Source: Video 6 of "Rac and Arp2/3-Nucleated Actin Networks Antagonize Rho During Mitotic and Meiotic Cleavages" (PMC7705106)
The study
The authors alter Rac and Arp2/3 activity in dividing sea urchin embryos and in maturing sea star oocytes, and film cell division, actin and Rho activity.

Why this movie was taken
It is part of the basic description of the first meiotic division, with no inhibitor or Rac mutant mentioned. It shows one bat star (Patiria miniata) oocyte, induced to mature with hormone and injected with two mRNAs. White is rGBD-GFP, a rhotekin-based sensor that labels zones of active Rho; red is mCherry-EMTB, which marks microtubules. Single panel. Spinning disk confocal, 60x objective; a 20 µm medial slab was taken at 0.5 µm steps. The caption gives one image every 30 s, so 15 frames would span about 7 min, but no clock is visible in the first and last frames, so the real span is unsure. No scale bar or labels are visible in those frames either.

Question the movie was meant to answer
Where and when is active Rho seen in the oocyte during first polar body formation, and how does this relate to the microtubules?

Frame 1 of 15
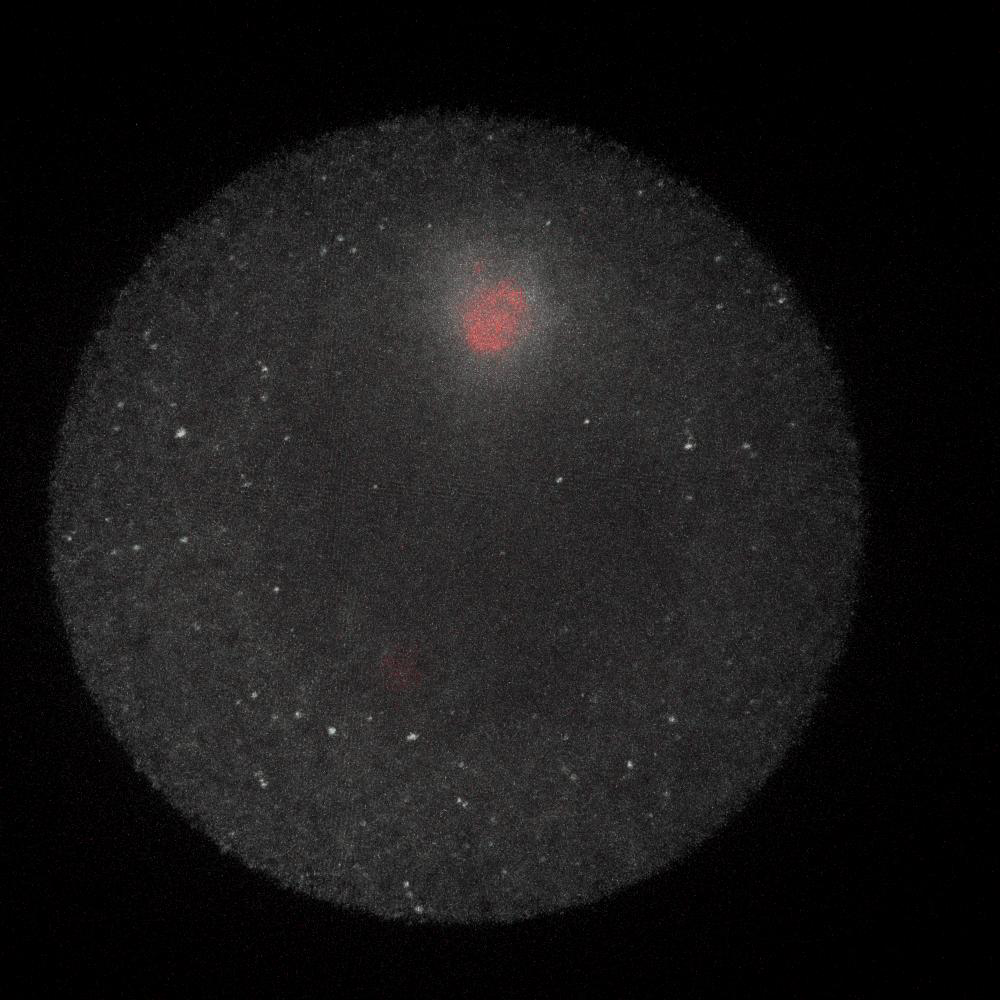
This bat star oocyte is being driven through meiosis by maturation hormone. In sea stars generally, the hormone triggers germinal vesicle breakdown, and a small meiotic spindle forms and attaches to the cortex at the animal pole. After anaphase, signals from the spindle are thought to activate Rho through the GEF Ect2; Rho-GTP then drives formin-based actin assembly and myosin II contraction, pinching one chromosome set into a tiny polar body and leaving the egg nearly all its cytoplasm. The two probes test how these events are linked: EMTB binds microtubules, while rGBD binds Rho-GTP and so should gather where Rho is active at the membrane.

At present the oocyte is round, with no polar body and no distinct cortical Rho zone. EMTB marks one compact microtubule mass toward one side, probably the meiosis I spindle at or approaching the animal pole, though its poles cannot be resolved. The diffuse rGBD halo around it is cytoplasmic and fades gradually, so it more likely reflects soluble sensor in yolk-poor cytoplasm, perhaps left by the germinal vesicle, than active Rho. Scattered rGBD puncta show no relation to the spindle, and a faint, distant EMTB patch remains unidentified. The oocyte therefore appears to be before cytokinesis.

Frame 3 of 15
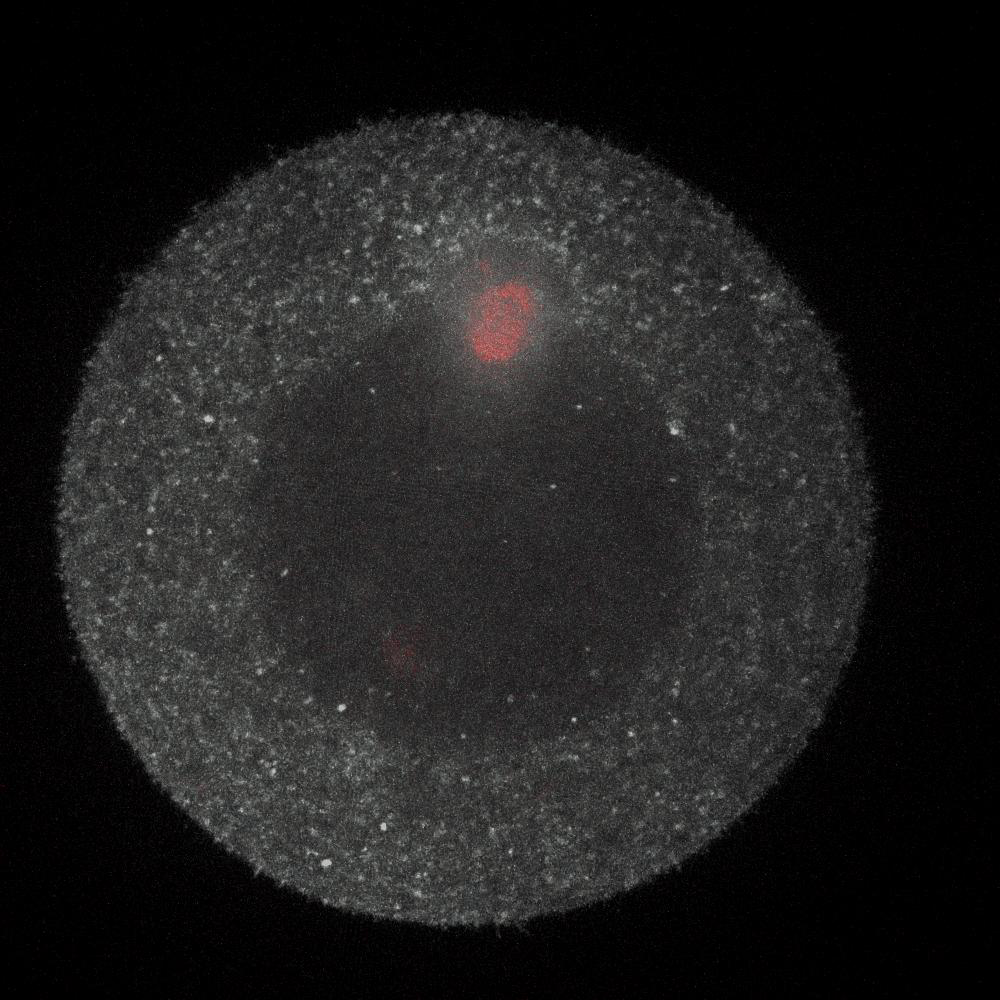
The oocyte is switching on Rho across its whole imaged cortex, before any polar body furrow appears. rGBD recruitment begins faintly, then rises sharply in the latest step, as dense patches replace the few isolated puncta. These patches fill a broad outer band, probably where the curved cortex passes through the imaged slab, while the deeper cytoplasm stays dim. A focus shift alone is unlikely, since the oocyte outline and spindle barely change.

In sea star oocytes generally, falling Cdk1-cyclin B relieves inhibition of RhoA, probably through Ect2, and a contractile band sweeps from the vegetal to the animal pole at about 40 µm per minute (PMC5636809). Loss of Cdk1 inhibition probably explains this rise. Here, however, the cortex brightens on all sides within the same step, with no delay toward the spindle, so no sweep is resolved. The EMTB-marked spindle looks slightly longer, consistent with early anaphase but not proof. An arc of rGBD borders its outer end, perhaps a first hint of the local zone. The cytoplasmic halo around the spindle weakens slightly, possibly as soluble sensor moves to the cortex.

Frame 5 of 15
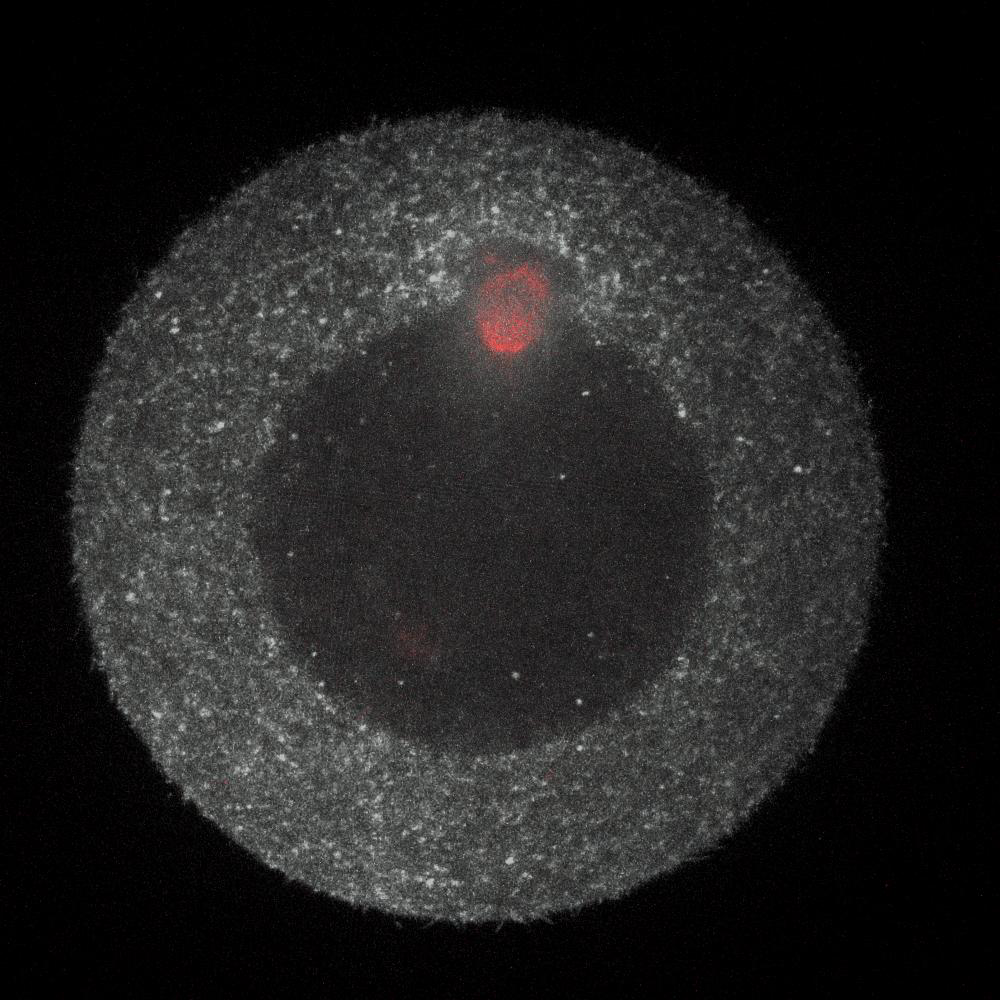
The oocyte is adding a local Rho response around the outer end of the spindle to the general activation of its cortex. rGBD patches strengthen across the cortex in the first step and then roughly level off, staying somewhat weaker on one flank. Near the spindle, however, the earlier faint arc gathers into brighter clusters on both sides, leaving a dimmer gap directly over the outer end. This supports the arc as an early polar body zone and fits a ring of active Rho seen obliquely, though no closed ring or furrow is visible.

The spindle lengthens slightly and moves a little outward. Its outer half broadens without losing much EMTB signal, its middle thins and its inner end brightens by nearly half. Microtubules are therefore beginning to resolve into two masses, which fits anaphase better than a simple loss from one end; tilt could contribute. In other oocytes, Ect2 localized by centralspindlin or astral microtubules sets this ring, which may explain why the patches flank the spindle. The spindle's inward position in this view need not mean it is detached, because the slab includes sloping cortex.

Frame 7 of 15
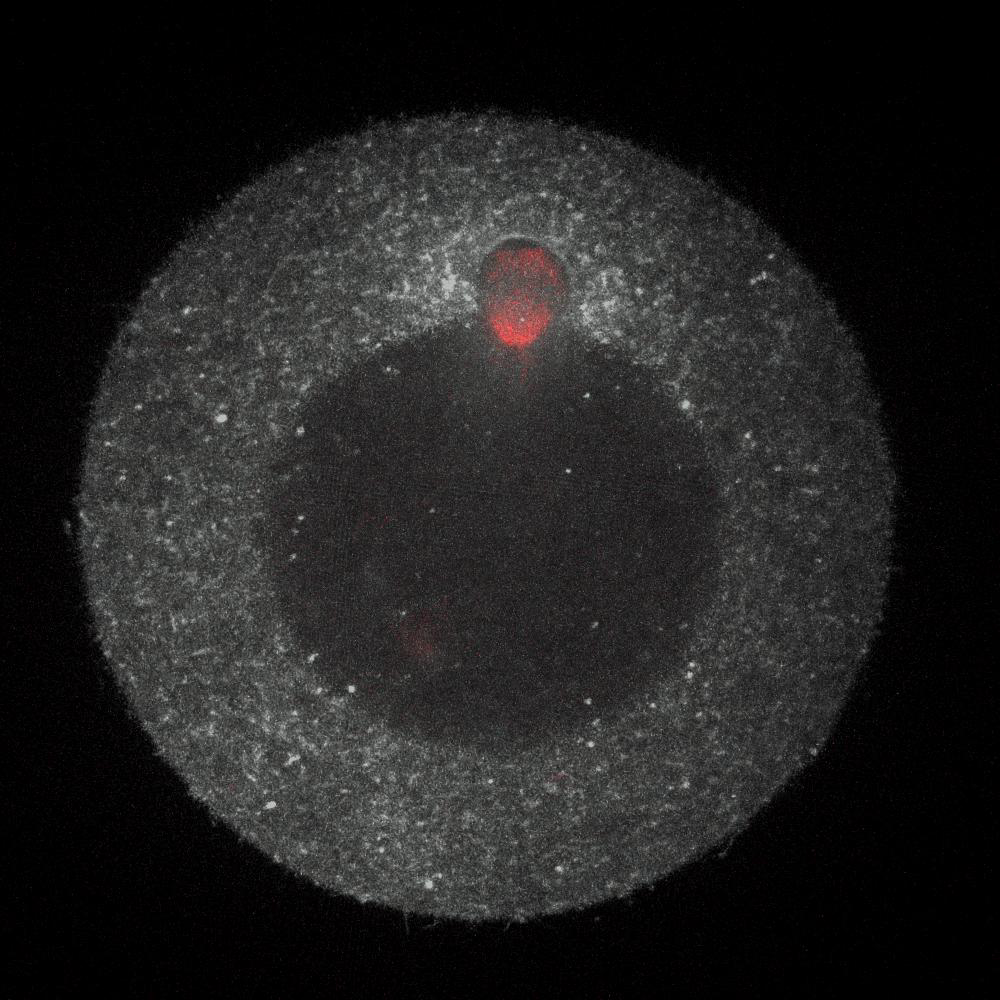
The oocyte is now outlining the future polar body site with active Rho, as the spindle draws apart into two masses. In the latest step the cortex over the outer spindle becomes a smooth, sharply rounded Rho-poor area, edged by a thin rGBD line with a dim crescent just inside it. The brightest rGBD clusters sit on both flanks, nearer the spindle's middle and inner half than its tip. This strengthens the oblique-ring interpretation, although closure cannot be seen. The border may be the ring's inner edge rather than the outline of a bulge, so outward growth is not yet shown. In sea star oocytes the polar body still protrudes when Rho-driven contractility is blocked, and only pinching off fails (PMC5636809), so the Rho zone more likely prepares constriction than pushes the cap out.

EMTB in the middle of the spindle falls by more than a third, while the inner end stays strongest and faint strands reach from it into the cytoplasm. The halves remain bridged, but the widening gap supports anaphase.

Away from the spindle, Rho patches become sparser, especially on one flank, and some look streaked. The general activation is probably subsiding while the local zone persists; the streaks may reflect cortical tension or flow.

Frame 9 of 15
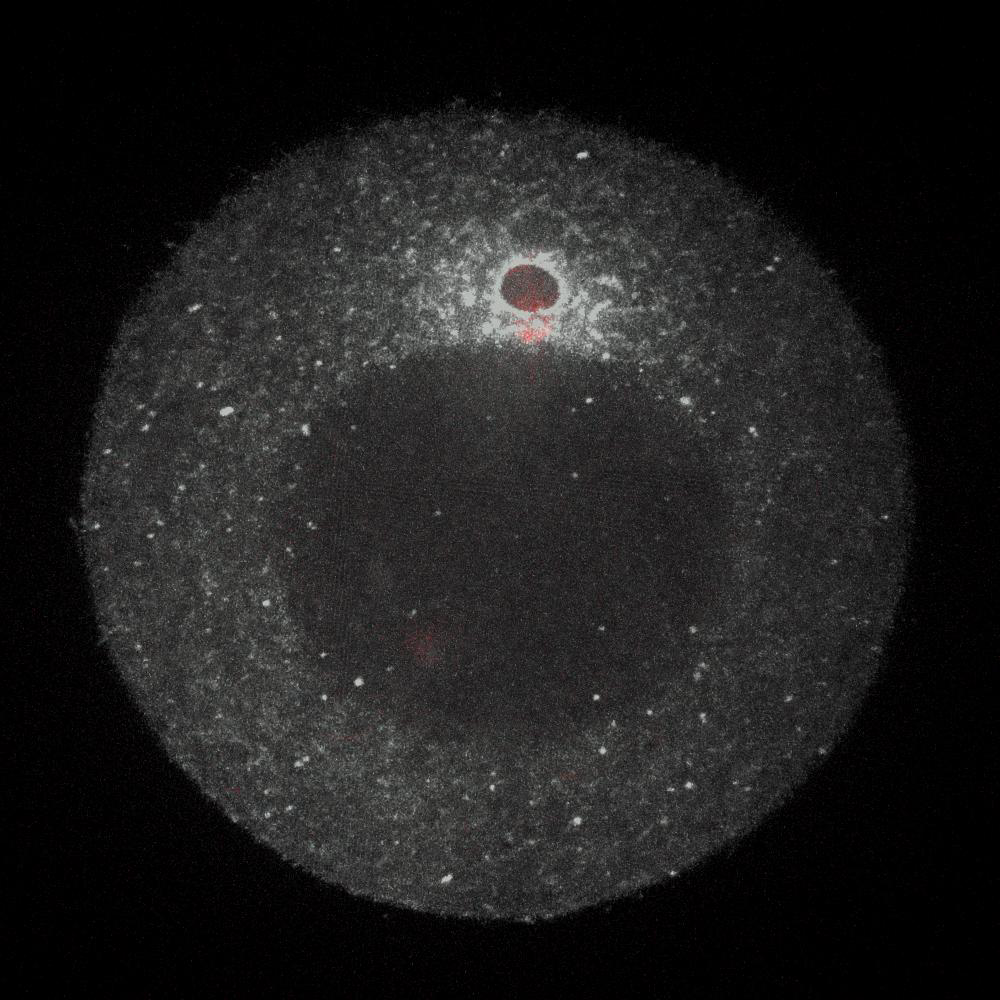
The oocyte is now concentrating active Rho into a closed collar around the outer spindle and appears to be tightening it. In the first step rGBD strengthens along the rounded border and notches the junction between the two spindle halves. In the second, it becomes a thick, continuous ring whose Rho-poor interior narrows by roughly a third. This settles the ring interpretation and suggests actomyosin is constricting. Beyond the collar's outer side, a dim rounded patch appears, bounded by a faint arc of rGBD. It may be the emerging polar body seen obliquely past its neck, though its outline is incomplete.

EMTB spans the junction in the first step and still lies within the ring's inner side in the second, so chromosome separation and abscission are not shown. Within the opening its signal barely changes. The sharp drop is instead at the spindle's tip and inner half, where the bright collar now overlies them, so masking by rGBD may explain much of it, although spindle disassembly could contribute.

Distant Rho patches fade further while irregular ones persist beside the ring. Perhaps spindle-derived Ect2 activation sustains Rho here as inhibition prevails elsewhere; cortical flow could also gather it.

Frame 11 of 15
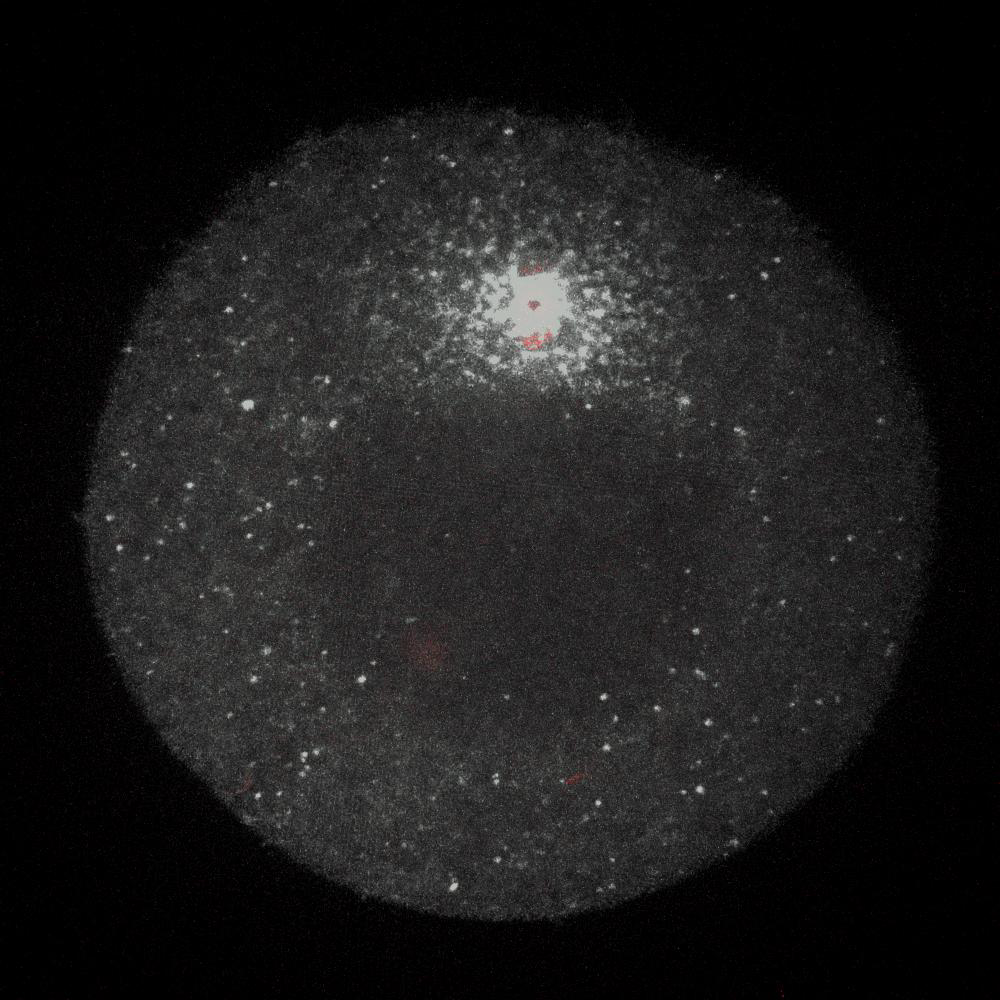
The oocyte is now nearly closing the collar of active Rho around the polar body's connection. The Rho-poor opening roughly halves in width in each step, to a dot, so its absolute closure slows. The collar's outer limit shrinks far less, turning the ring into a nearly solid disc: probably actomyosin draws the neck inward while Rho stays active in the gathered cortex, though inward spread of Rho activation or signal saturation could contribute.

EMTB persists as a trace in the opening, with small patches on the outer and inner sides. This fits two spindle remnants linked by midzone microtubules through the neck, although strong rGBD may mask more EMTB. In animal cytokinesis, such a bundle can sustain Ect2 activity. Complete closure and abscission remain unproven.

Around the collar, Rho breaks into coarser clusters as the distant cortex dims. Local Rho therefore outlasts the general activation, probably through spindle-derived cues, perhaps aided by cortical flow.

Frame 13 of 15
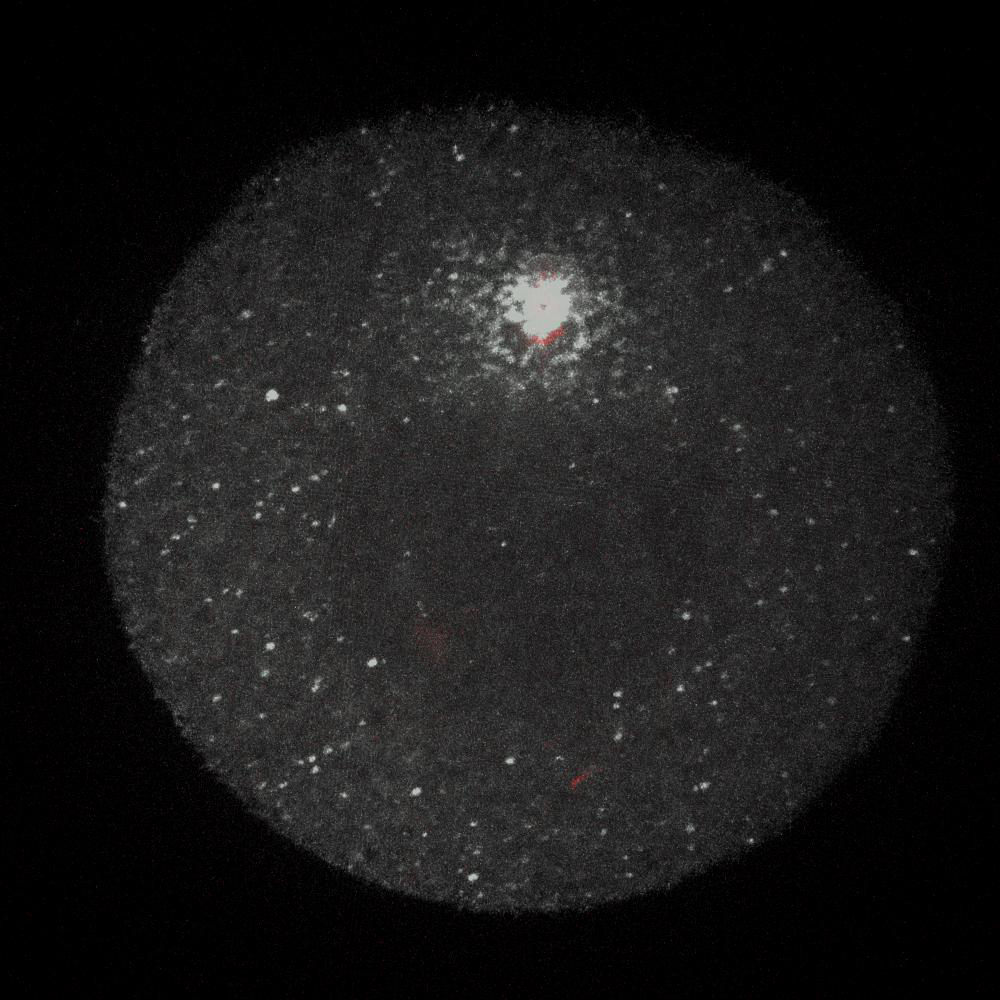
The oocyte has nearly finished constricting the polar body neck, and it is now confining active Rho more tightly to that site. The Rho-poor opening narrows mostly in the first step, then persists as a faint point. EMTB is still just detectable there, consistent with midzone microtubules compacted into a bridge, so neither full closure nor abscission is shown.

Beyond the disc's outer edge, a small rounded cap becomes clearer, with weak rGBD, a thin rim and traces of EMTB. This is probably the polar body seen obliquely, and it supports outward bulging. On the oocyte side, EMTB gathers into a brighter crescent against the disc, perhaps the retained spindle half reorganizing toward meiosis II, although tilt or less masking by rGBD could contribute.

The surrounding Rho clusters dim and retreat toward the neck, mainly in the second step. The disc's core stays bright, but its brightest area shrinks by about two-fifths over the two steps, so inactivation reaches the collar's margin too. In this species the RhoGAP RGA-3/4 itself accumulates in the polar body furrow (PMC9206115), so GAP absence is unlikely to spare the neck. More probably, spindle-derived Ect2 cues outweigh inactivation there.

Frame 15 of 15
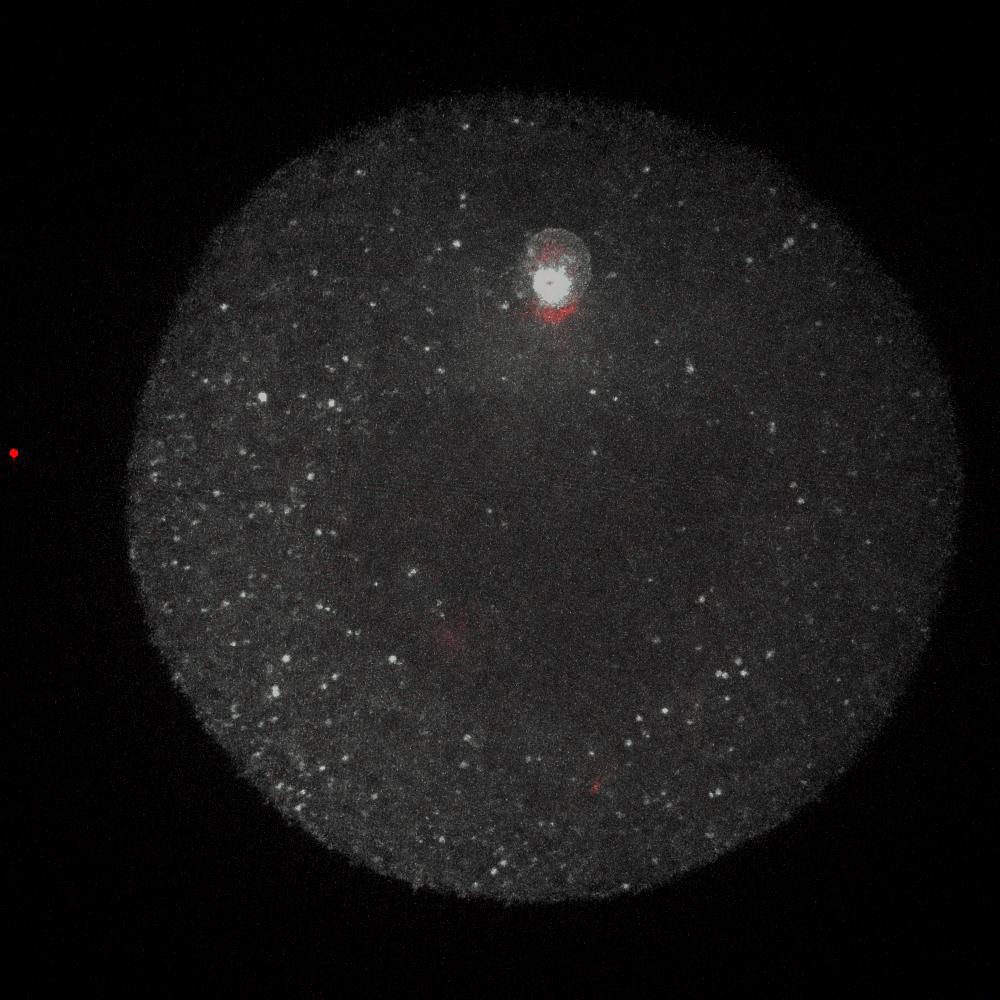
The oocyte now carries a distinct first polar body and has restricted strong Rho activity to the neck joining them. The cap completes a smooth, round outline with weak rGBD and a patch of EMTB inside, which confirms the outward bulge I could only infer earlier.

Most Rho clusters around the neck disappear in the first step, lingering longest on one flank, and are nearly gone by the second. The disc also shrinks to about three-fifths of its width but stays bright. Because the clusters fade without enlarging the disc, inactivation explains their loss better than flow alone; RhoGAPs or feedback from contractility, as known from the sea star contraction wave (PMC5636809), could drive it. The remaining scattered puncta are about three times as numerous as at the start, mostly on one side of the oocyte. They are isolated and stand on a cortex that has otherwise dimmed to or below its starting level on most sides, so they need not mark renewed Rho activation.

EMTB on the oocyte side broadens into a crescent with faint inward strands, perhaps the retained half-spindle reorganizing for meiosis II. A faint central point persists in the disc, but EMTB there can no longer be told from the surrounding disc, so a midzone bridge is only possible and abscission is still not shown.

